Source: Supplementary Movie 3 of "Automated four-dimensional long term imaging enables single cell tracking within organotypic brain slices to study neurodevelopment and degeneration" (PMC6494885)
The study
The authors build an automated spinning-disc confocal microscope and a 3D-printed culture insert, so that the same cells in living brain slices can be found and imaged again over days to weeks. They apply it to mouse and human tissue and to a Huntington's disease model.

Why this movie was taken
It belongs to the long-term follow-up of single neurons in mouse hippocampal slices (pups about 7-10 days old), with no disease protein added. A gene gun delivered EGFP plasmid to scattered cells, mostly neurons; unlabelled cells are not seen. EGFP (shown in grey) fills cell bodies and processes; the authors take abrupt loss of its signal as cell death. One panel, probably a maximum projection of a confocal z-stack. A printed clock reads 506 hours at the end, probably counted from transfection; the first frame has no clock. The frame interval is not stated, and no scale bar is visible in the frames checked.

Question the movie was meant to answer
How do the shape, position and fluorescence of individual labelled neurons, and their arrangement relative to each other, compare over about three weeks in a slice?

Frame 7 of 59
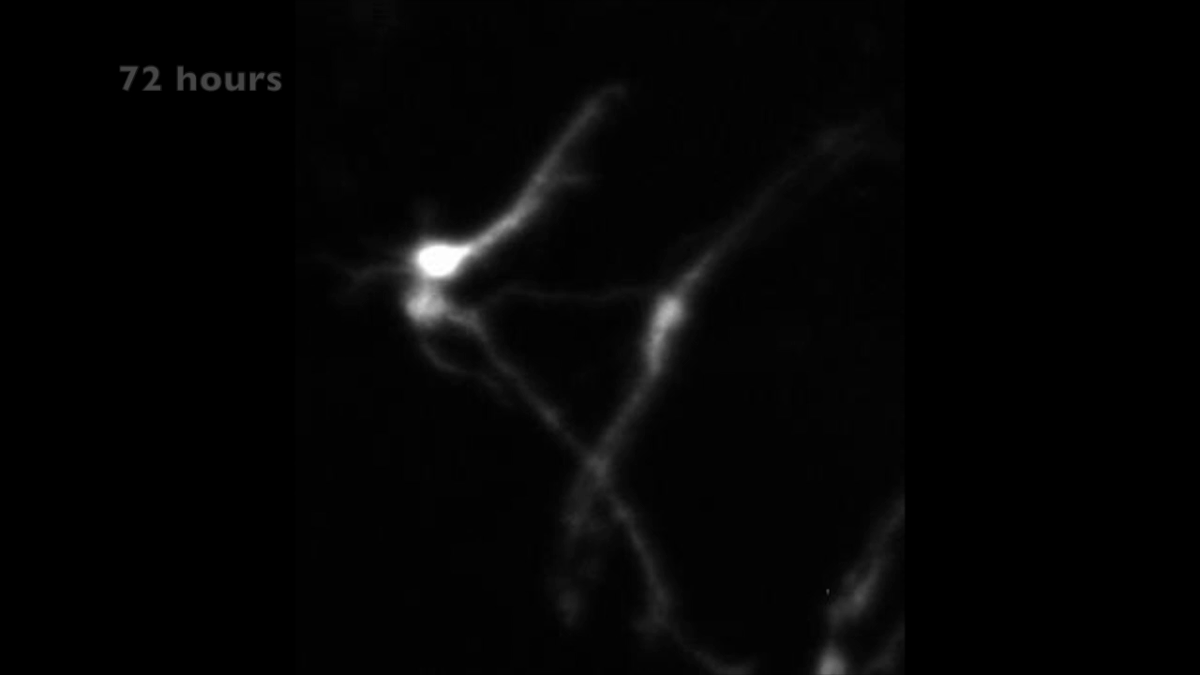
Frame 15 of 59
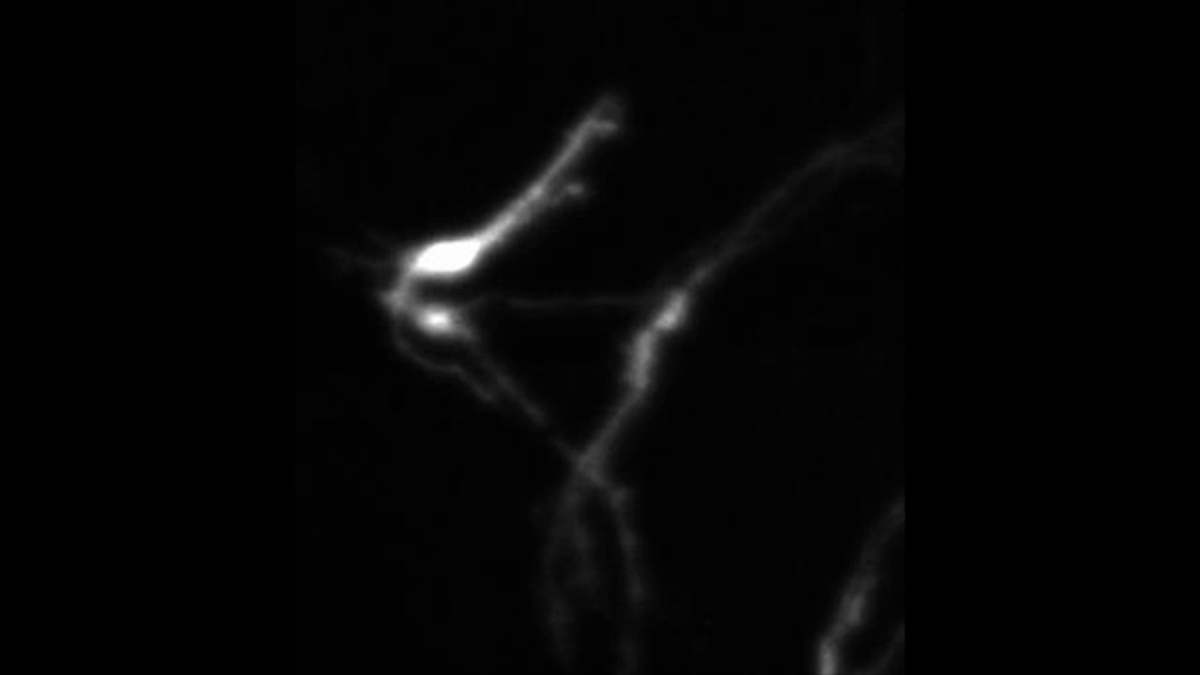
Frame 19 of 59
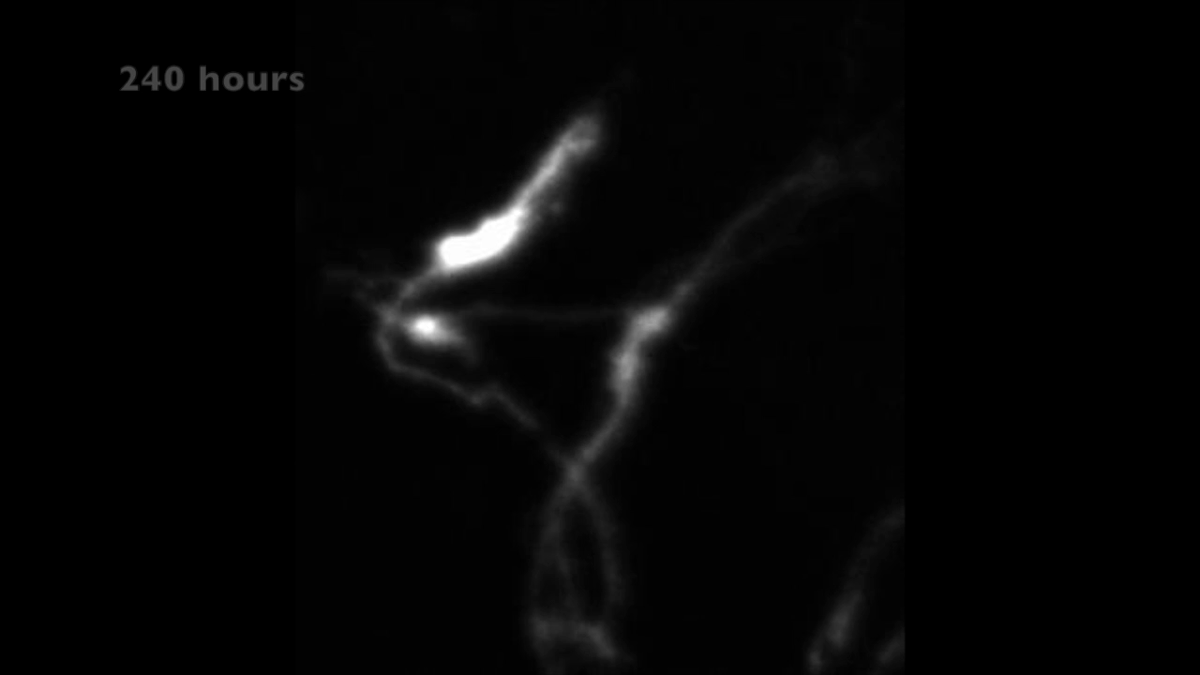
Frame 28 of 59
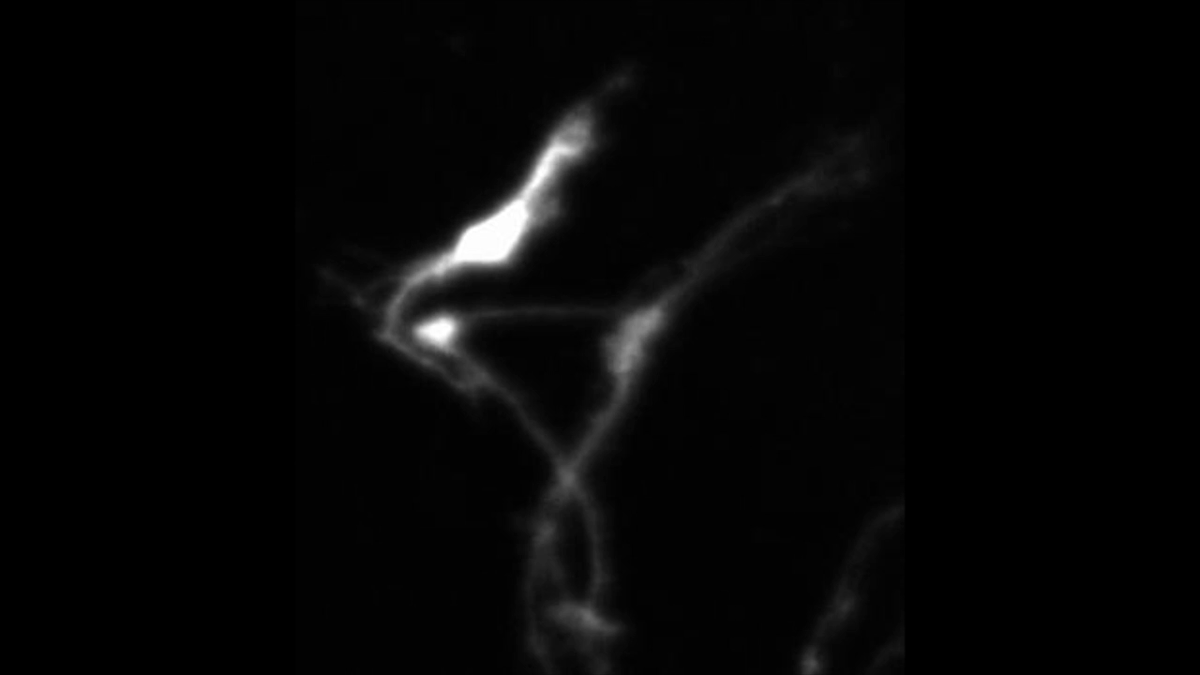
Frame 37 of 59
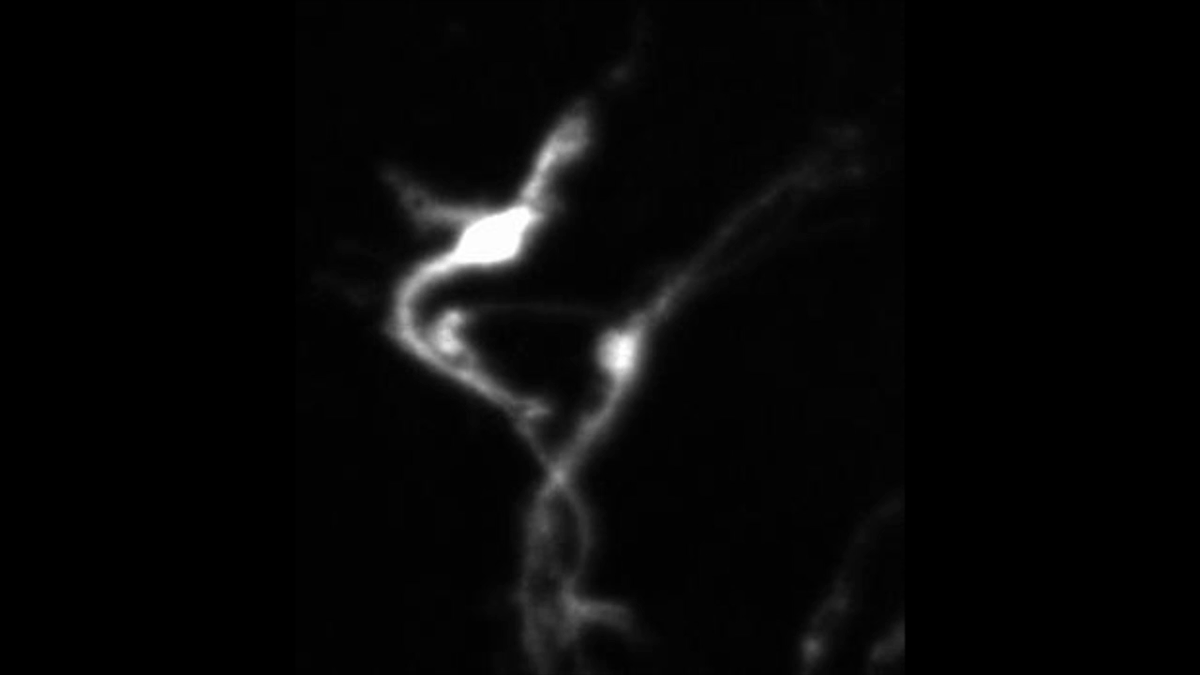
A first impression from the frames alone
A neuronal soma appears to slide into its own dendrite, leaving a thin trailing process. Seen: the soma starts close to the basal fork, then its trailing end pulls away between frames 14 and 19, leaving a thin curved process while the stretch to the hooked dendrite tip shortens. The fork, neighbour and crossing do not move with it, and the soma does not return by frame 28. Established: somal translocation is a migration mode of immature neurons, and has been reported for differentiated granule cells in kainate-treated hippocampal slices. Inference: an already branched neuron with no disease protein may be relocating its soma over days. Cytoplasmic redistribution or tilt could mimic this.

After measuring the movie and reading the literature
A neuron's cell body slid along its dendrite
In a cultured mouse brain slice, the bright cell body of one of three followed neurons shifted by about its own length (roughly 30 micrometres) along its own main process over about four days and left a thin stretch where it had been, though no marker showed whether the nucleus moved too.

The deciding test cannot be made here: nothing labels the nucleus and only a projection is available. What can be said concerns one neuron of three followed in this movie.

Neuron 1 of Fig. 4c begins with its wide body at the base, beside a fork of basal processes. Over the fifth to eighth of 20 distinct images the body moves nearly halfway to the hooked tip and leaves a thin curved segment. Matching to Fig. 4c dates this to about 120-216 h; the printed clock is out of step. The path from bend to tip stays 258-274 px while the signal peak goes from 30 to 118 px, then holds at 112-120 px, about 30 um. The old site loses 79% of its signal and narrows from 34 to 22 px while the whole cell brightens. Clipping moves the peak the wrong way. Landmarks also drift, contrary to the first reader, but in other directions.

Some measurements weaken the reading. The old site partly refills by image 13, though it stays thin. In neuron 3 the brightest point wanders and one site loses 56% before recovering, so brightness alone can mislead. The one-way, held change of width in neuron 1 is what sets it apart. I put somal translocation at about 68% and a cytoplasmic shift around a fixed nucleus at about 18%. Whether the motion is active, and why it happens, is untested; neuron 2 jumped about 25 um shortly before, so local tissue forces may contribute.

It does not repeat elsewhere: 0 of 2 Movie 2 cells pass the same test, one being ambiguous, and the Fig. 4a cell keeps its body at the same end. Counted together, 1 of 6. The paper itself found only 7 of 622 neurons moving more than two soma lengths.

The paper shows this cell in Fig. 4c and discusses soma movement, but the passages read do not describe a soma entering its own process. It links much of the movement to late neighbour death; this shift ended about nine days before the two labelled neighbours degenerated, though unlabelled deaths are unknown. The nearest opened work, PMC8414139, shows granule cell somata moving into a dendritic branch after kainate, with untreated cells judged stationary. What remains new is small: one measured, slower case without added convulsant, in a cell of unproven type. A nuclear label with three-dimensional distances to fork and tip would settle it.

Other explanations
1) EGFP or cytoplasm shifting around a fixed nucleus: about 18%, raised after the extra tests. For: no nuclear label; neuron 3's peak wanders 135-183 px and one of its sites loses 56% and recovers; the old site of neuron 1 later refills partly; Movie 2's right cell shifts its peak without narrowing. Against: neuron 1's shift is larger, one-way and held, and the old segment stays 20-23 px wide against 34 before.
2) Tissue shear or pulling as sole cause: about 9%; as the force behind the motion it is not excluded. For: landmarks drift 10-50 px, neuron 2 jumps about 25 um a day or two earlier, cultured slices flatten. Against: constant path length and different vectors.
3) Tilt or projection change: about 3%. It would shorten the whole path.
4) Saturation or rising EGFP: about 1%. Excluded for the main shift.
5) Early degeneration: about 1%. The text puts clumping at 432 h and fragmentation at 456 h.

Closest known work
Nearest opened: PMC8414139 (passages). After kainate, differentiated EGFP granule cells in mouse hippocampal slices shift the soma into a dendritic branch within 8 h (effective distance 8.1 vs 3.1 um in controls); untreated cells were judged not to move, but neutralising Reelin moved cells in healthy slices. Same kind of event; here no added convulsant, days not hours, about 30 um, cell type unknown.
PMC4963407 (opened, passages): same kainate/Reelin line of work; describes somatic translocation, citing Murphy and Danzer 2011 and Chai et al. 2014.
PMC6494885 (source, opened): soma movement in general and this cell's panels.
PMC3115751 (Murphy and Danzer 2011): tried, not available; title seen only as a citation.
PMC5335612: abstract opening only, maturing granule cells in slices.
Left as new: a description and measurement of this one cell's early shift.

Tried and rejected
Patch phase correlation as drift reference: failed for the bottom-right cell, rough elsewhere. Thresholded centre of mass: pulled by brightening. Peak alone: also wanders in neuron 3. Vacated-site test on neuron 3: no held shift, but a transient 56% loss at one site. Same test in Movie 2: right cell peak moves 32 to 52 px (images 4 to 20), site at s=14 falls at most about 33% with no narrowing, centroid fixed; left cell no shift (peak 7-16 px); neither counted. Neuron 2's jump between images 2 and 3: real at those sites, path not traced because it overlaps neuron 1. Late change of neuron 1 from (509,236) to (462,345) at image 18: seemingly a whole-cell shift at changed registration, not taken as a return, but its position against the old fork was not measured. Searches found no spontaneous pyramidal-cell match. Dropped from the first version: the suggestion that relocation is commoner than the paper's 1%.

